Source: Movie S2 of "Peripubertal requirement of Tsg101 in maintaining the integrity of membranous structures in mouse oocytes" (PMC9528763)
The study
Tsg101 is a component of the ESCRT-I complex, which acts in endosomal sorting and other membrane events. The authors delete it only in oocytes by crossing floxed Tsg101 mice with Zp3-cre mice (deleted: Tsg101 d/d; control: Tsg101 f/f), and compare oocytes from females of different ages.

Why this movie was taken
It is one of four movies covering two genotypes and two age groups. This one shows Tsg101 d/d oocytes from Group I, prepubertal females 21 to 27 days old. Females were primed with PMSG; oocytes were collected at the germinal vesicle (GV) stage, freed of cumulus cells and cultured in M16 medium under oil at 37°C. A single field is seen in greyscale transmitted light, with no fluorescent marker. A JuLI time-lapse microscope took images at 1-h intervals; the methods give 12 h of recording, but the file holds about 18 distinct frames, so its exact length is uncertain. No clock or scale bar is printed.

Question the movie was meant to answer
What happens to the appearance and maturation stage of each oocyte during culture when Tsg101 is absent?

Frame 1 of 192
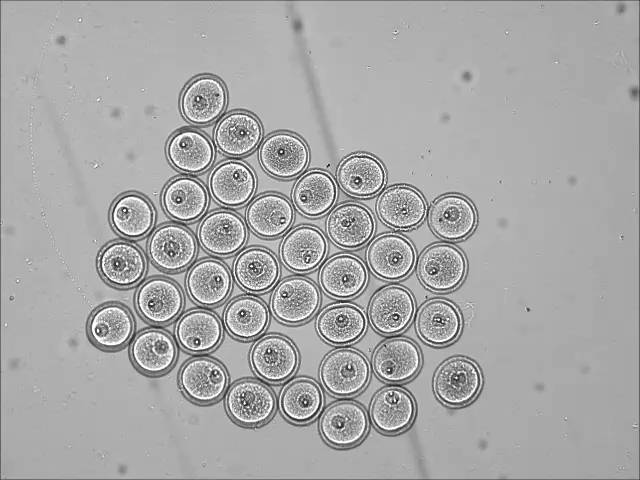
These are about 40 mouse oocytes, each inside its zona pellucida and stripped of the cumulus cells that support it in the follicle. Nearly all still appear arrested in meiotic prophase I: a round germinal vesicle holding a prominent nucleolus is visible in most, central in some and near the cortex in others, and no polar body is evident. In the follicle, cGMP from the somatic cells keeps oocyte cAMP high and CDK1 inactive. In culture without an inhibitor, cAMP normally falls, CDK1 activates, and the germinal vesicle breaks down within a few hours; a first polar body typically follows by about 8 to 12 h.

Zp3-cre acts during oocyte growth, so these cells have probably grown without Tsg101, the ESCRT-I subunit that helps sort ubiquitinated cargo into multivesicular endosomes for lysosomal degradation. They nonetheless fill their zonae, with smooth outlines and little perivitelline space, so they look alive and well grown. Several contain coarse granules or vesicles, often around the germinal vesicle, while others have fine, even cytoplasm. Those granules could be swollen endosomes, but unlabelled light cannot identify them, and this field has no control. Culture now tests whether the oocytes can resume meiosis and stay intact.

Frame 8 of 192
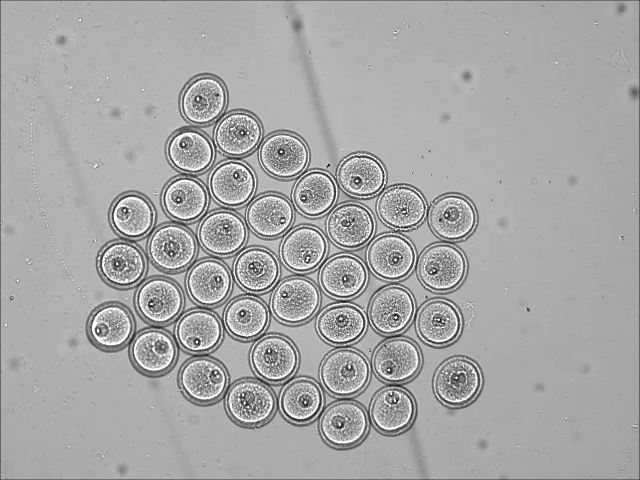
The oocytes have not visibly changed: each germinal vesicle and nucleolus seen at the start is still in the same position, no polar body has appeared, and the cytoplasmic granules keep their arrangement. The cells therefore still look arrested in prophase I, with smooth outlines and no shrinkage or lysis.

This says nothing about Tsg101, because these frames repeat the first time point: the file holds only 14 distinct images across its 192 frames, and the opening one is held. Even the granules, which would be expected to shift in a living oocyte over an hour, have not moved. The stillness should not be read as a block to meiotic resumption. Whether CDK1 becomes active enough to dismantle the nuclear envelope can only be judged once a later time point appears.

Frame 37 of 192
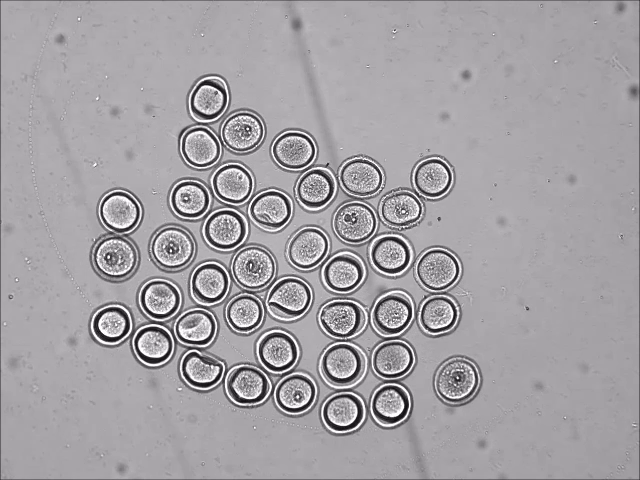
Most of these Tsg101-deleted oocytes have resumed meiosis: the germinal vesicle and nucleolus have vanished from about 31 of 40. This is the first new image after a held opening, so it falls about 1 h into culture if the hourly images are consecutive, or up to 3 h if the hold stands for missed hours. Either fits normal denuded mouse oocytes, which break down the germinal vesicle at about 0.9 h on average (PMC9562117). CDK1 has therefore probably become active enough to dismantle the nuclear envelope, so losing Tsg101 does not prevent this step. About nine still show a nucleolus, many of them the coarsely granular cells; these may be slower or less competent. No polar body is clear yet.

Many oocytes have also drawn away from the zona, with a thick dark rim, and a few are dented or pointed, one with its tip still at the zona. Normal mouse oocytes are tightly attached to the zona until maturation is triggered and then let go (PMC5429605); uneven release could produce these shapes. The companion Tsg101 f/f oocytes of the same age separate and dent at the same stage, so neither change needs loss of Tsg101. Several nucleolus-bearing cells still fill their zonae, but at least two have the dark rim, so the link is imperfect. Focus change may exaggerate the rim, and hyperosmotic medium remains possible.

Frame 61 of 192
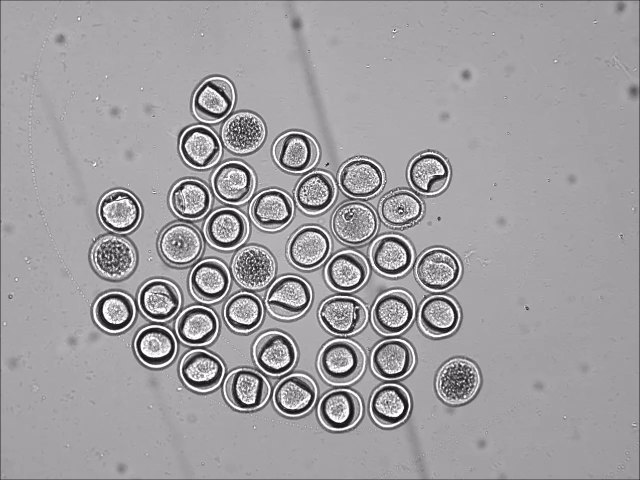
The oocytes are now splitting into two fates. Four of the nine cells that had still held a nucleolus two hours earlier have died, or are dying: dark, coarse granules fill each cell right up to the zona, and no nucleus or distinct cell edge remains. Two collapsed in the first hour and two in the second, so the failure is abrupt in each cell. The plasma membrane has probably ruptured, letting water in and the contents spread, although extreme vacuolation is possible. In three of them the nucleolus went with the collapse, which should not count as meiotic resumption. The fourth had already lost its nucleolus an hour before it darkened, while still pale and filling its zona, so it may have broken down its nucleus first. Swollen endolysosomes could underlie the deaths, but that is a guess.

Two other nucleolus-bearing oocytes lost theirs without darkening, so they were probably just slower. Three still show one.

Most remaining oocytes stay separated from the zona, and more are angular or dented. At least two earlier indentations have rounded out, suggesting that some deformations are reversible rather than terminal. No clear polar body is visible.

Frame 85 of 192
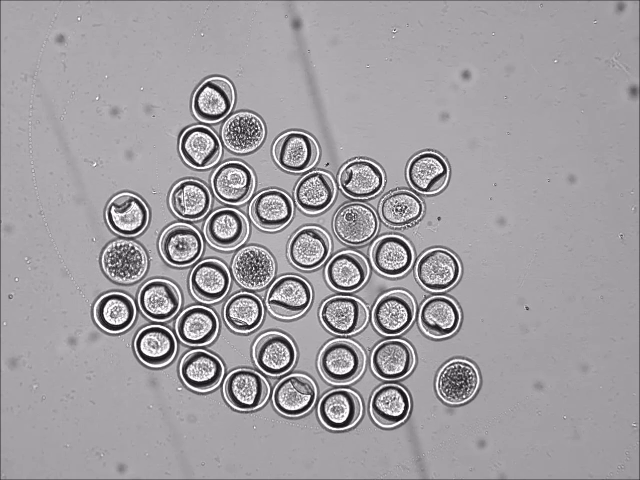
The surviving oocytes are still remodelling their surfaces, but no further cells have died; the four collapsed ones are unchanged. Among the cells newly separating from their zonae, one keeps a dark nucleolus-like spot throughout, which further weakens the link between zona release and nuclear breakdown, unless the spot is only a remnant. Others become dented as they separate. In an oval oocyte, the nucleolus fades and a cluster of dark spots takes its place near the centre; these could be vacuoles or swollen endosomes, but that is a guess.

The dents come and go: several folded or notched cells are rounder, while new hollows open in others, some deep and lens-shaped against the zona. These cells are therefore deforming, not simply collapsing. In normal mouse oocytes, cortical tension drops during meiosis I as myosin-II is excluded from the cortex (PMC7125192), so uneven zona attachment or perivitelline fluid could probably indent it. The companion Tsg101 f/f oocytes hollow in the same way, so lost membrane traffic is not needed to explain it.

At about 5 h of consecutive hourly images (7 h at most), no polar body is convincing, and none would yet be expected in most cells. A lens-shaped pocket should not be counted as one.

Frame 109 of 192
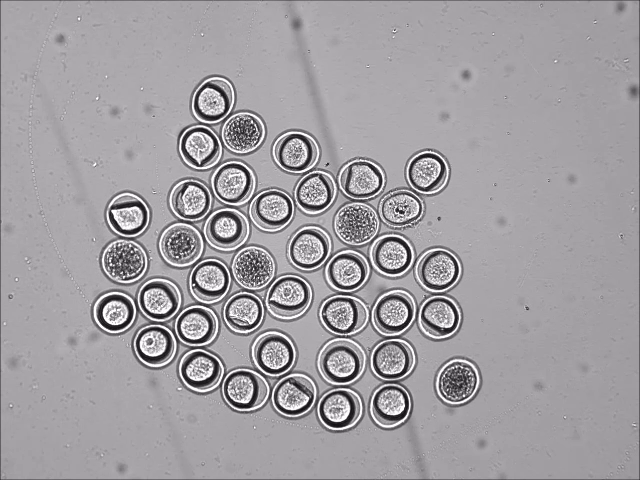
Two more oocytes have died, making six, and both come from the small group that still showed a nucleolus or nucleolus-like spot two hours earlier. The first had filled its zona and became coarsely granular throughout within about an hour. The second, which had drawn away from the zona, followed an hour or so later: its dark rim vanished and its contents now spread toward the zona around a darker granular core. That supports membrane failure with swelling, though a cause upstream, such as endolysosomal damage, remains a guess. Death is so far concentrated in cells slow or unable to break down the nucleus. The oval oocyte, which also kept its nucleolus late, is still intact with dark central spots.

Most other oocytes survive, and several deep hollows have flattened or rounded out, so their cortex can still recover shape. No convincing polar body is visible. If the images are consecutive this is about 7 h (9 h at most), and normal denuded oocytes finish extrusion at about 8.8 h on average (PMC9562117), so the absence does not yet suggest delay or arrest in meiosis I.

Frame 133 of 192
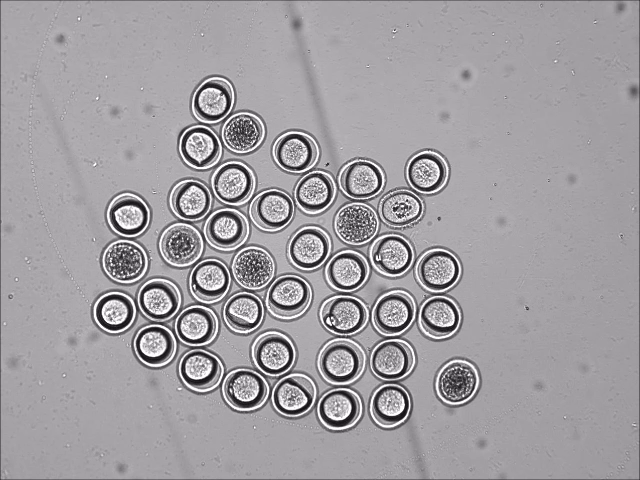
Some Tsg101-deleted oocytes may now be finishing meiosis I. At about 9 h of consecutive hourly images (11 h at most), close to the normal mean of about 8.8 h for denuded oocytes (PMC9562117), two have a compact body at the cortex, inside the perivitelline space, that was absent about an hour earlier. The larger, with a refractile rim, sits against an oocyte that had a flattened side and has since rounded up; it is the best candidate yet for a first polar body. The second is smaller and could be a bleb or fragment, and one or two other oocytes show only tiny cortical specks.

If these are polar bodies, these cells managed spindle migration, anaphase and furrowing without Tsg101. ESCRT proteins help with final abscission in other cells, where ALIX can recruit ESCRT-III alongside the Tsg101 route (PMC10390626), but light microscopy cannot show whether that bridge is cut. Most survivors still show no clear polar body, as would be expected if the wave is just beginning.

The dead cells stay at six. Several dented or pointed oocytes have rounded further, again showing that these deformations are reversible, and the oval oocyte remains intact with dark central granules.

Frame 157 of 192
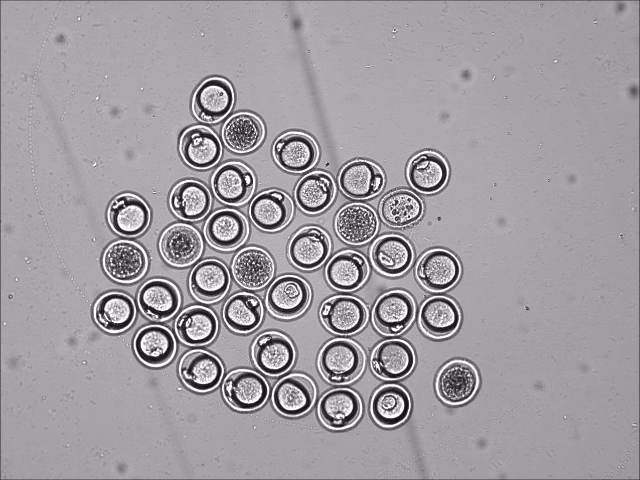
The Tsg101-deleted oocytes are completing meiosis I almost together. Over two hourly images, about 9 to 11 h if consecutive (11 to 13 h at most), compact refractile bodies become visible in the perivitelline space of about 29 of the 33 oocytes that are neither dead nor the oval one; about two-thirds of the new ones form in the first hour. Both earlier candidates persist, so they were probably true first polar bodies, and most cells are not arrested in meiosis I.

The near-synchrony fits a cohort that broke down its nuclei together by the first new image, about 9 to 10 h before this wave. APC/C has probably destroyed cyclin B1 and securin, allowing anaphase and cortical furrowing without Tsg101. Bridge severing remains unresolved. In the companion Tsg101 f/f movie polar bodies also become visible over these images, starting one image earlier in a few more cells, so no large delay is apparent. Several oocytes flatten beside the new body, probably from cortical remodelling there.

About four survivors show no clear polar body, though one could be hidden above or below the cell. Deaths stay at six. The oval oocyte remains intact, but its dark inclusions are rounder and more dispersed, with no polar body.

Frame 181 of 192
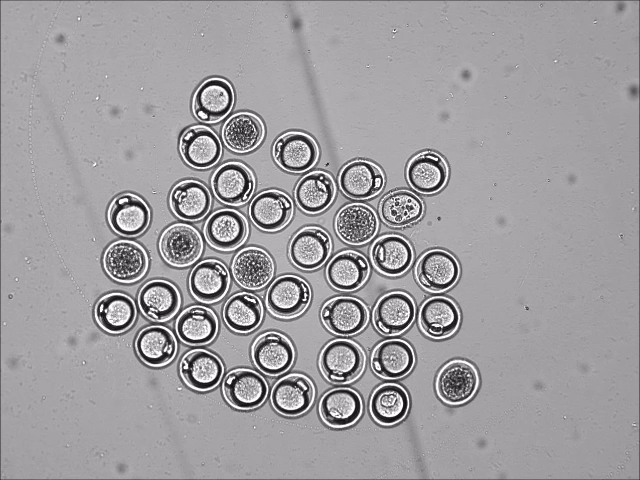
Nearly all the surviving Tsg101-deleted oocytes have now finished meiosis I. Three of the four without a clear polar body gain one during these two hours, which end at about 13 h of consecutive hourly images (15 h at most): one in the first hour, two in the second. At least one of the late pair was flattened on that side beforehand, so these cells probably divided late rather than hiding an earlier polar body. About 32 of the 33 non-oval survivors now have one; the exception is round, somewhat granular and possibly still in meiosis I.

Most polar bodies persist, becoming smoother and often bar-shaped against the zona, probably pressed there as the oocytes round up. A few shift around their oocyte, which suggests rotation inside the zona. The survivors do not fragment, and probably now sit in metaphase II, where Emi2 normally restrains APC/C, but the spindle cannot be seen. Deaths stay at six, and the oval oocyte still holds its dark inclusions without dividing.

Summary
These oocytes start in prophase I arrest; CDK1 activation normally drives nuclear breakdown, and APC/C then allows anaphase and polar body extrusion. The file holds 14 distinct images: the first is held for 36 frames and each later one for 12. Times below assume consecutive hourly images; if the opening hold stands for missed hours, all are 2 h later. By about 1 h, 31 of the 40 Tsg101 d/d oocytes had lost their germinal vesicle, and many had drawn away from the zona. From about 1 to 9 h, many surfaces dented and recovered, so those shapes did not signal death. Four mostly granular oocytes that had still held a nucleolus at 1 h collapsed by about 3 h and two more by about 7 h, probably through membrane failure. Two candidate polar bodies appeared by about 9 h, about 29 were present by 11 h, and 32 of the 33 non-oval survivors had one by about 13 h. One round survivor showed none. The oval oocyte stayed intact and undivided as its dark inclusions became larger and more dispersed. Most survivors then rounded up and kept their polar bodies, probably in metaphase II.

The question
Without Tsg101, most oocytes from these young females resumed meiosis (frame 37) and extruded an apparent first polar body (frames 133 to 181), about 32 of 40. Six became dark and coarsely granular without dividing (frames 49 to 109), and one remained oval with inclusions. The movie answers the question clearly for visible stage and appearance, but only partly for the role of Tsg101, because it contains no control. In the companion movie of Tsg101 f/f oocytes of the same age, nuclear breakdown, zona release, dents and polar bodies come at similar stages, but none of about 43 oocytes darkens and collapses. So the timing and dents look normal, whereas the six deaths may reflect loss of Tsg101; one field per genotype cannot prove it. Normal denuded oocytes average about 0.9 h to nuclear breakdown and 8.8 h to extrusion (PMC9562117), so no large delay is evident. Spindles, chromosomes and abscission remain unseen.

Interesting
First, all six deaths struck oocytes that kept a nucleolus or similar spot after most had broken down their nuclei. About six control oocytes were also slow, but all lost the nucleolus one image later and lived. In the companion movie of older Tsg101 d/d oocytes, most keep a nucleolus for hours and many then darken, as if the failure worsens with age. Immature chromatin or damaged endolysosomes could link poor competence to death. The association is fairly secure, the cause uncertain. Hoechst chromatin staining before culture, LysoTracker, galectin-3 and a membrane-integrity dye, alongside Tsg101 f/f cells, would test it.

Second, dents opened and rounded out before polar bodies formed, and dented cells still divided. The control oocytes did the same, so this is probably ordinary behaviour in this culture. Cortical softening in meiosis I (PMC7125192) with uneven zona attachment is plausible; medium osmolarity is an alternative. I am confident in the reversibility, not the mechanism. Imaging F-actin and myosin, varying osmolarity and removing the zona would help.

Third, the oval oocyte survived while its inclusions enlarged and dispersed. They could be fusing endosomes, vacuoles or lipid, and one cell may be idiosyncratic. LAMP1, EEA1 and BODIPY labelling, electron microscopy and Tsg101 re-expression across more cells could distinguish these.

